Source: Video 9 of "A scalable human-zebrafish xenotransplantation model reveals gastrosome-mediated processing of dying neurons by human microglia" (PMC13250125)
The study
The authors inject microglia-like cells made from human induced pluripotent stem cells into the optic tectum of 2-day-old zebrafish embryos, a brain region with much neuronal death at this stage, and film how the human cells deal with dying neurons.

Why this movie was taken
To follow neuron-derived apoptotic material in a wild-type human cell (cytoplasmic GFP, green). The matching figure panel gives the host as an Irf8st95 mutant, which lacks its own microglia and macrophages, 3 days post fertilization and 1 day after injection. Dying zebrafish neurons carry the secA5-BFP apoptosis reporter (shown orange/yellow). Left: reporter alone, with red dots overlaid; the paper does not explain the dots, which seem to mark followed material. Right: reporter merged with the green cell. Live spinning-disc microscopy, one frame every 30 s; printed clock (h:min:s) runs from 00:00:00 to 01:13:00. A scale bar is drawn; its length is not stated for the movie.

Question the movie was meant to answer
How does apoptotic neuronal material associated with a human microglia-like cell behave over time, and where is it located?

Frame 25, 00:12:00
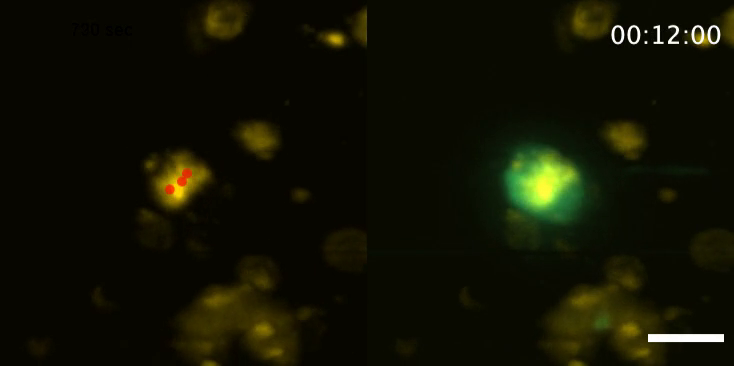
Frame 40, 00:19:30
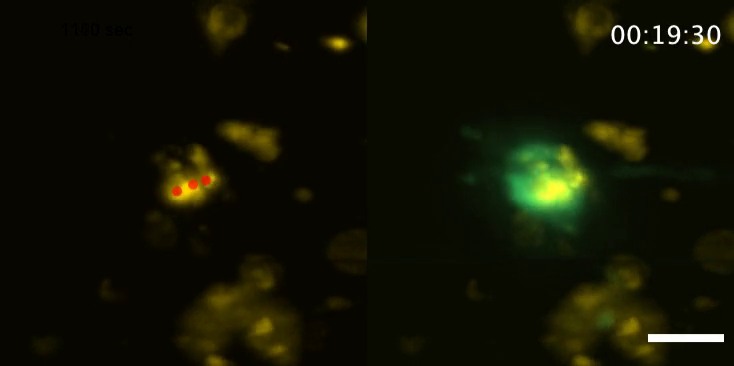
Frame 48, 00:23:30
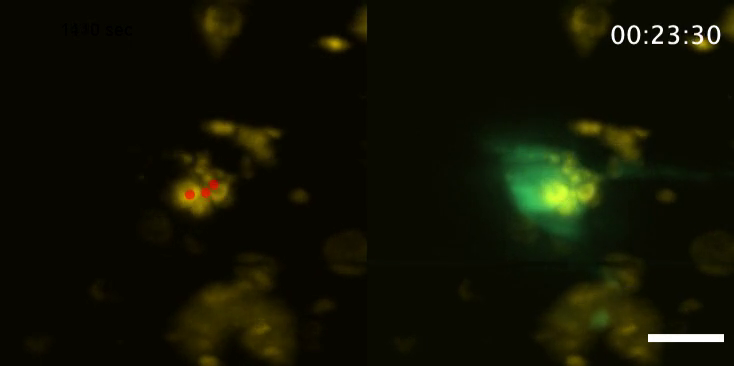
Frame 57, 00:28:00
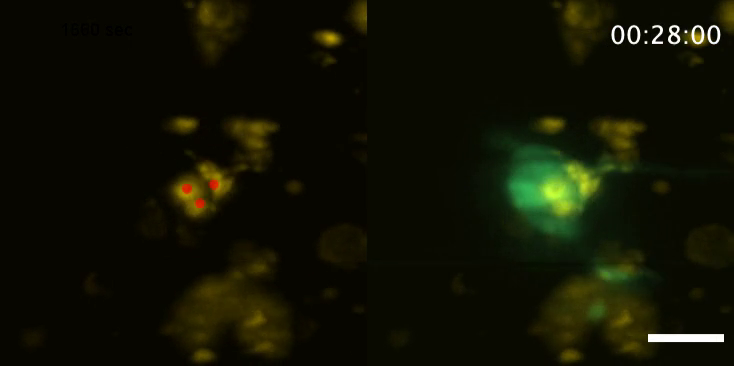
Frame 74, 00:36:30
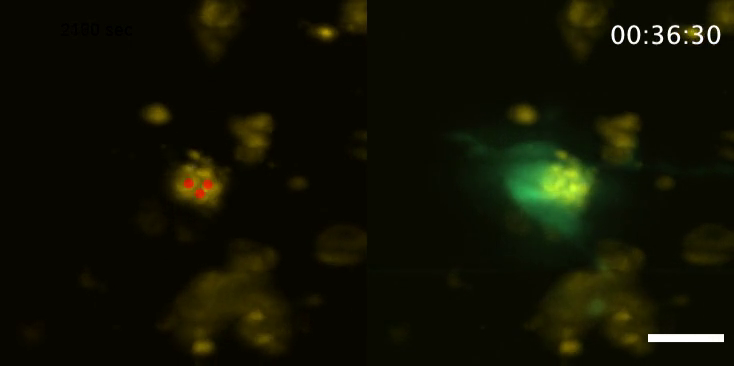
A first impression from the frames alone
The corpse beside the human process is progressively drawn out and broken up, which suggests piecemeal handling. Seen: this corpse is round at the start, turns irregular once the process passes beside it, then becomes a strip, splits into lobes, forms beaded links toward the cell (about 52:00-54:00 and from 01:04:00) and ends as a chain of small pieces. Most other corpses in view keep a recognisable outline. secA5-positive beads lie along the process. Inference: the human cell may pull or nibble fragments (trogocytosis-like) instead of engulfing the corpse whole. No bead is clearly seen entering the cell, and apoptotic corpses also fragment by themselves.

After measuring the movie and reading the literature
A touched dead neuron breaks up, cause unknown
Beside one transplanted human microglia-like cell, one round dead fish neuron becomes an irregular chain of pieces over about an hour while the cell touches it repeatedly and once briefly covers it, but the film does not show that the contact breaks it or that the cell eats a measurable share of it.

Cause comes first, because it is untested. Deciding it needs a 3D comparison, photoconversion or ablation, none possible here. The test I could run went against contact as the driver: across the three GFP pulses on the corpse, the loss of compactness was no larger than in ordinary stretches of the film (0 of 3).

What is seen is one corpse beside one human cell. It starts as a compact ball (solidity about 0.96), loosens from about frames 25-40 and ends as a lobed chain (0.60-0.75 after frame 109). No frames are repeated. The contact is richer than first described: GFP lies along its lower side from about frame 43 and covers it in three pulses; in one of them, frames 99-104, it spreads over the corpse and withdraws. I infer an aborted wrapping attempt. Later, links point toward the hub, and one bead between them merges with the hub edge by about frame 112; whether it came from the corpse or was a hub finger is unresolved.

Nibbling is not shown. The largest apparent fragment, the bright oval, left the corpse's signal at its starting level, so it was probably a separate body. The corpse dims by 10%, less than the 25% of an untouched mass. Small bites could hide in this.

Contact does not generally break corpses here. Of three touched targets followed in other movies, none broke up: one was wrapped, released twice and then taken whole (Video 7), one was taken whole (Video 6), one kept its shape (Video 4). Of three untouched corpses in this movie, two stayed compact and one became irregular. That leaves a difference, but in numbers too small to use. Nor is a contact-free start secure: the outline in Fig. 3A draws a process reaching the corpse at 0 s.

The paper shows the altered corpse in Fig. 3A without marking it, and discusses only cargo aggregation in the cell. It reports aborted cups elsewhere (Fig. 2H). The nearest paper opened describes zebrafish Müller glia and fragmentation of a secA5-labelled corpse; dying zebrafish neurons also fragment themselves. What remains new is a single example beside a human cell.

My judgement: probing, with one failed covering, of a corpse whose break-up has no shown dependence on the cell (0.60); drawing out by contact 0.20; piecemeal uptake 0.12; depth effects 0.08.

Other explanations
1. Piecemeal (trogocytosis-like) uptake by the human cell. For: links toward the hub, one bead that ends at the hub, a lower lobe that fades in frames 114-127. Against: no loss beyond dimming, bead origin unresolved, 2 of 2 uptake events seen elsewhere (Videos 6, 7) are whole. Probability 0.12.
2. Contact mechanically draws out the corpse without uptake. For: links form after the largest pulse; late solidity is lowest. Against: 0 of 3 pulses stand out from background steps; Video 7 and Video 4 targets keep their shape. Probability 0.20.
3. Mainly z or projection effects. For: the oval adds signal; signal rises during the wrap. Against: continuous thin links and progressive beading. Probability 0.08 as the whole explanation; likely for the oval.

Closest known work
Nearest: PMC10820749 (passages opened). In zebrafish retina a Müller glial cell moves a SecA5-YFP target, which is then fragmented and distributed to neighbours. Same: live zebrafish, same kind of reporter, corpse splitting next to a phagocyte. Differs: Müller glia, after capture, fragments passed to other cells. Left as new: one example beside a human microglia-like cell in brain, without proven cause.
PMC9674339 (passages opened): zebrafish microglia with the same secA5-BFP reporter; about 40% of cups abort. Differs: no corpse break-up in the passages read.
PMC4553390 (passages opened): dying zebrafish spinal neurons bleb and form AnnexinV fragments after laser injury. Same: fragmentation of the dying neuron itself. Differs: ablated motor neurons.
PMC7612538 (passages opened): several Drosophila macrophages clear a single fragmenting corpse. Differs: organism.
PMC5964317 (abstract only): microglial trogocytosis of presynapses.

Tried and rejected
Break-up triggered by GFP pulses: tested, 0 of 3 outside the background range; dropped my earlier statement that shape loss follows the largest pulse as support for cause. Bright oval as a torn fragment: not supported by signal. Measured against my own reading: the corpse dims 10% and falls to 39k in frames 121-132 before recovering, so small losses cannot be excluded; corpse signal rises from 47k to 60k during the wrap, a possible GFP or z effect, although GFP and corpse signal are uncorrelated over frames 60-147 (rho -0.07). Top-ring solidity is contaminated by a neighbour and the frame edge. Automatic solidity in Video 7 failed, so that comparison is by eye. A coding error was fixed in a check.

